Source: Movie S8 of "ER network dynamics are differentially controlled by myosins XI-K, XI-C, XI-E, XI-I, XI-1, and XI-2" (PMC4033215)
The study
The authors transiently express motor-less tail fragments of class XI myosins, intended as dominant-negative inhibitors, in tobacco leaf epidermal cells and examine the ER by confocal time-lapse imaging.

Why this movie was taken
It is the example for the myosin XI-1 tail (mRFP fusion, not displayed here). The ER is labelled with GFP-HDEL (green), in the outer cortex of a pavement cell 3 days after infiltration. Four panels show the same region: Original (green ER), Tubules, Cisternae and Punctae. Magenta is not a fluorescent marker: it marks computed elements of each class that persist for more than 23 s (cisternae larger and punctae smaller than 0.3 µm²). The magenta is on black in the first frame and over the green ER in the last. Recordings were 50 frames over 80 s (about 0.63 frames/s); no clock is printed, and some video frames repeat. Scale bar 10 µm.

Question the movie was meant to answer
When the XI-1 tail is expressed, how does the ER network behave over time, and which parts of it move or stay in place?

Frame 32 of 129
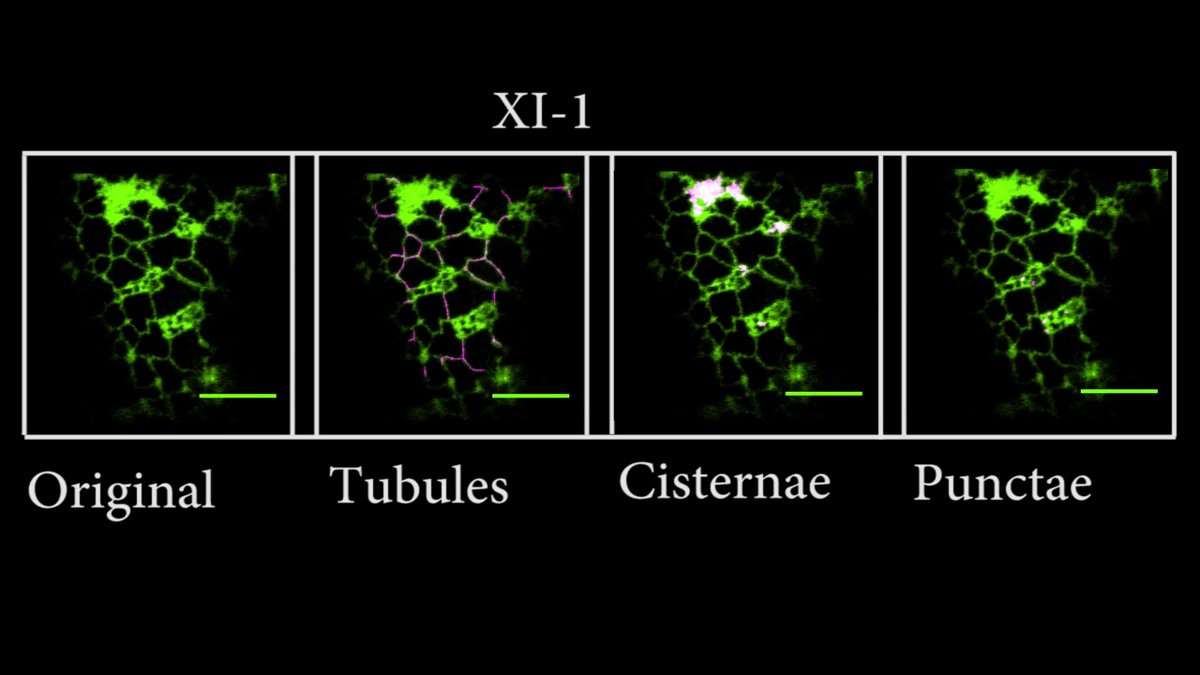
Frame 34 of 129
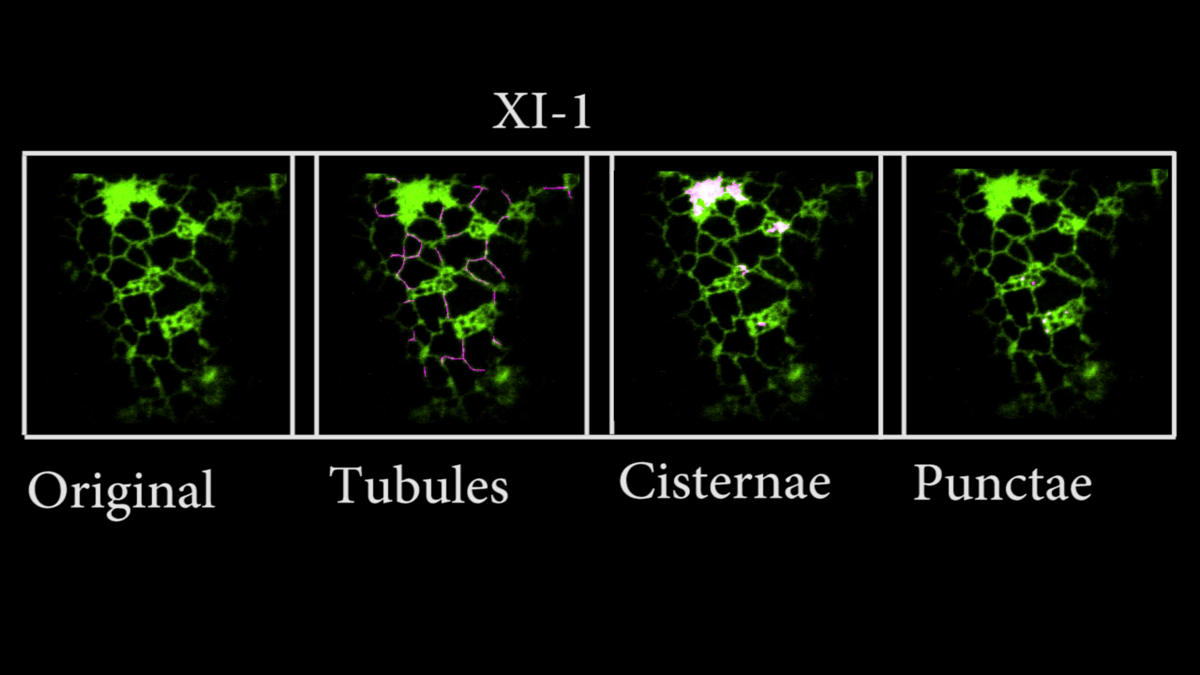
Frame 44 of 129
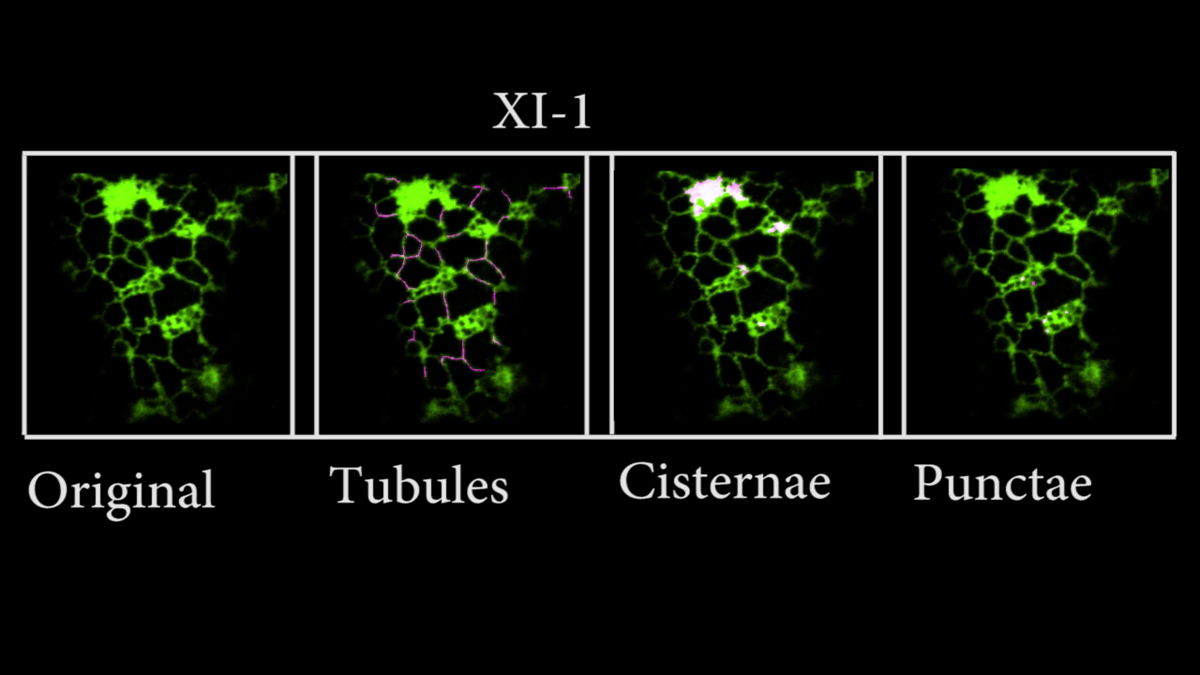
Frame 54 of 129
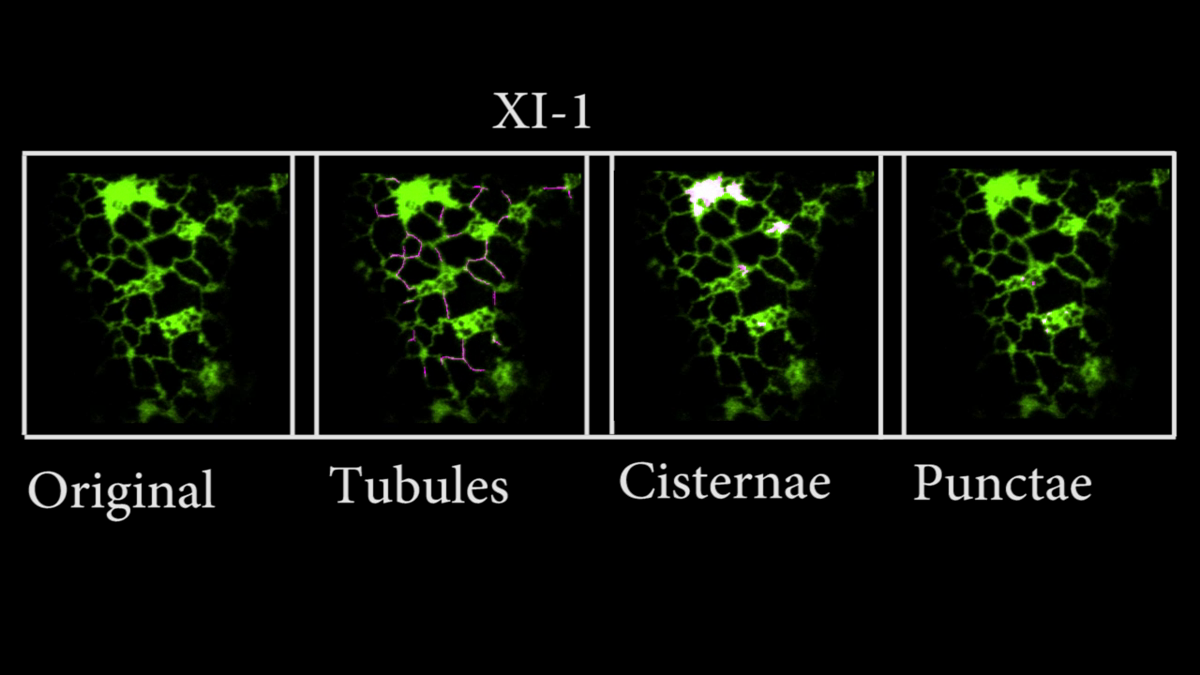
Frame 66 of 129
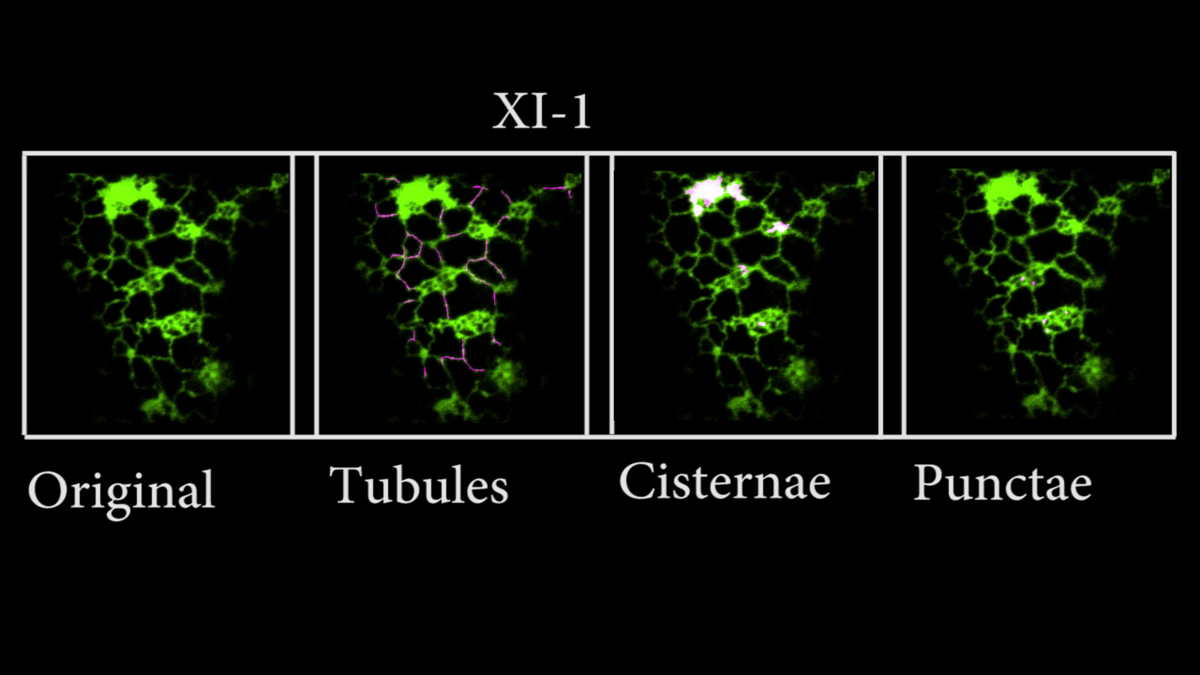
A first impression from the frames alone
A stationary tubule appears to run between mapped punctae while both patches deform around it. Seen: the joining tubule keeps its place through the recording although the central patch turns into a mesh of polygons and the lower patch flattens and lengthens. Its upper end meets a mapped puncta, its lower end meets the lower patch's puncta cluster, and another puncta lies where a tubule leaves below. Much of this line is also mapped as persistent tubule. Inference: punctae may mark fixed attachment points where a stable tubule enters a mobile mesh, so the tubule is a strut pinned at both ends. A duller option is that the classifier cut one persistent tubule into tubule and puncta pieces.

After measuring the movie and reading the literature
Still ER tubule, but no proven pinning points
In one plant cell, a thin tube of the endoplasmic reticulum stays still for about 80 seconds while the meshes at its two ends change shape, but most tubes in that cell are equally still and the mapped dots are no closer to tube ends than chance would put them.

In one leaf cell expressing the XI-1 tail, an ER tubule joins two perforated patches. The first reader proposed that dots mapped at its ends mark anchors pinning it like a strut. The decisive test, imaging contact-site markers, cannot be run on this movie, and the test that could be run came out against the idea.

The stillness is real. Over 49 distinct images the middle of the tubule wanders by only 0.05-0.08 µm. The patches change: similarity to the first images falls to 0.47 (lower) and 0.63 (central), against 0.85 around the tubule, and the lower patch lengthens, rotates about 20 degrees and shifts about 1 µm. A branch that visibly moves was detected by the same measure. At the patch edges, however, the tracked ridge is less steady (SD 0.34-0.38 µm), so the ends were not shown to be fixed.

Stillness is also the rule in this cell: the tubule ranks fifth of 18 branches and 78% move less than 0.15 µm. Single XI-K and XI-C cells give 80% and 85%, control and XI-A cells 29% and 12%. This agrees with the paper, where XI-1 has more persistent tubules than control and less frame-to-frame change.

The dots fare worse. Maps in frame 1 are displaced, while later overlays align. With aligned maps, the upper end is 0.52 µm from a dot, the lower end 1.51 µm, and the tubule leaving below 0.77 µm. All six dots average 1.48 µm from a tubule end; random persistent ER gives 1.68 µm (p=0.29). The test would catch six dots within 1 µm every time and four of six about three times in four, so one or two attachments remain possible. The upper dot is dim and not a brightness peak, though the other five stay bright. My approximate re-mapping changes the separate dots with the threshold, and the paper finds no significant difference in dots between XI-1 and control.

The method explains much of this: thick ER is subtracted from the tubule map, which the authors say disconnects tubules at dots or small cisternae, and Figs 2 and 5 show it for this cell.

Static nodes and tubules in plant ER are already described (PMC5216105; PMC6395764). Only the single-cell picture of a still tubule between deforming patches is left. A slowed network seen through a classifier is most likely (about 80%); dots pinning both ends, about 10%. What holds the tubule is untested, and the corrigendum could not be read.

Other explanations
1. Punctae are fixed attachments pinning the tubule at both ends (about 10%). For: the tubule keeps its place while the lower patch shifts about 1 µm and rotates; one end is 0.52 µm from a puncta; static ER nodes are established in plants. Against: mean puncta-to-end distance 1.48 µm against 1.68 µm for random ER, p=0.29; within the two patches only, p=0.37. Power is 1.00 if all six lay within 1 µm of an end and 0.77 if four of six did, so one or two attachments are not excluded. The ridge is less steady at the ends than in the middle. Untested: VAP27, NET3C or SYT1 markers. 
2. Network tension with slowed motors holds the tubule without discrete anchors (about 50%; can be true together with the best explanation). For: many tubules are equally still. Against: the patches at both ends still deform, so motion is not abolished. Untested: actin, force. 
3. Registration or repeated-frame artefact makes the stillness (under 3%). Against: other structures in the same 49 images move. 
4. Punctae coincide with tail-fusion spots: untestable. The S9 tail panel looks like an unchanging image displaced from the green.

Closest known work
PMC5216105 (opened in passages), nearest: persistency mapping finds static nodes (0.1-0.3 µm²), static tubules and cisternae, and trapping pulled ER around the same static nodes. Same: still tubules and fixed points. Differs: no still tubule between two deforming patches in the passages read. 
PMC6395764 (opened in passages): contact sites as fixed anchors; persistent nodes that moving tubules or cisternae pass over; puncta size matched to immobile sites. 
PMC7094074 (opened in passages): ER remodels around fixed nodes. 
PMC4033215 (opened, source): same cell and maps, anchors suggested, splitting at junctions stated; no distance test. 
PMC6355705 (not opened; search result): VAP27, NET3C and SYT1 at plant contact sites. 
Sparkes 2009 and Lin 2014 are known only through these papers. 
Left as new: only the single-cell description of a still tubule between deforming patches, and a negative distance test.

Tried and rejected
Frame 1 maps for distances: rejected, displaced from the ER. First panel registration failed for the cisternae panel through a wrong crop and was redone; the overlay in a check is not used. Adding small cisternae to the distance test: not closer than chance in S8 (p 0.28-0.42); p=0.026 in S5 and 0.012 in S1 against thick ER only, not against all ER (0.39, 0.054); small cisternae alone in S7 p=0.035 with three objects. These are many uncorrected tests, so a weak general tendency is not excluded. My re-mapping never reproduced the authors' map exactly; it shows sensitivity, not their true error. Tail-fusion spots against tubule ends: rejected because that panel is displaced.

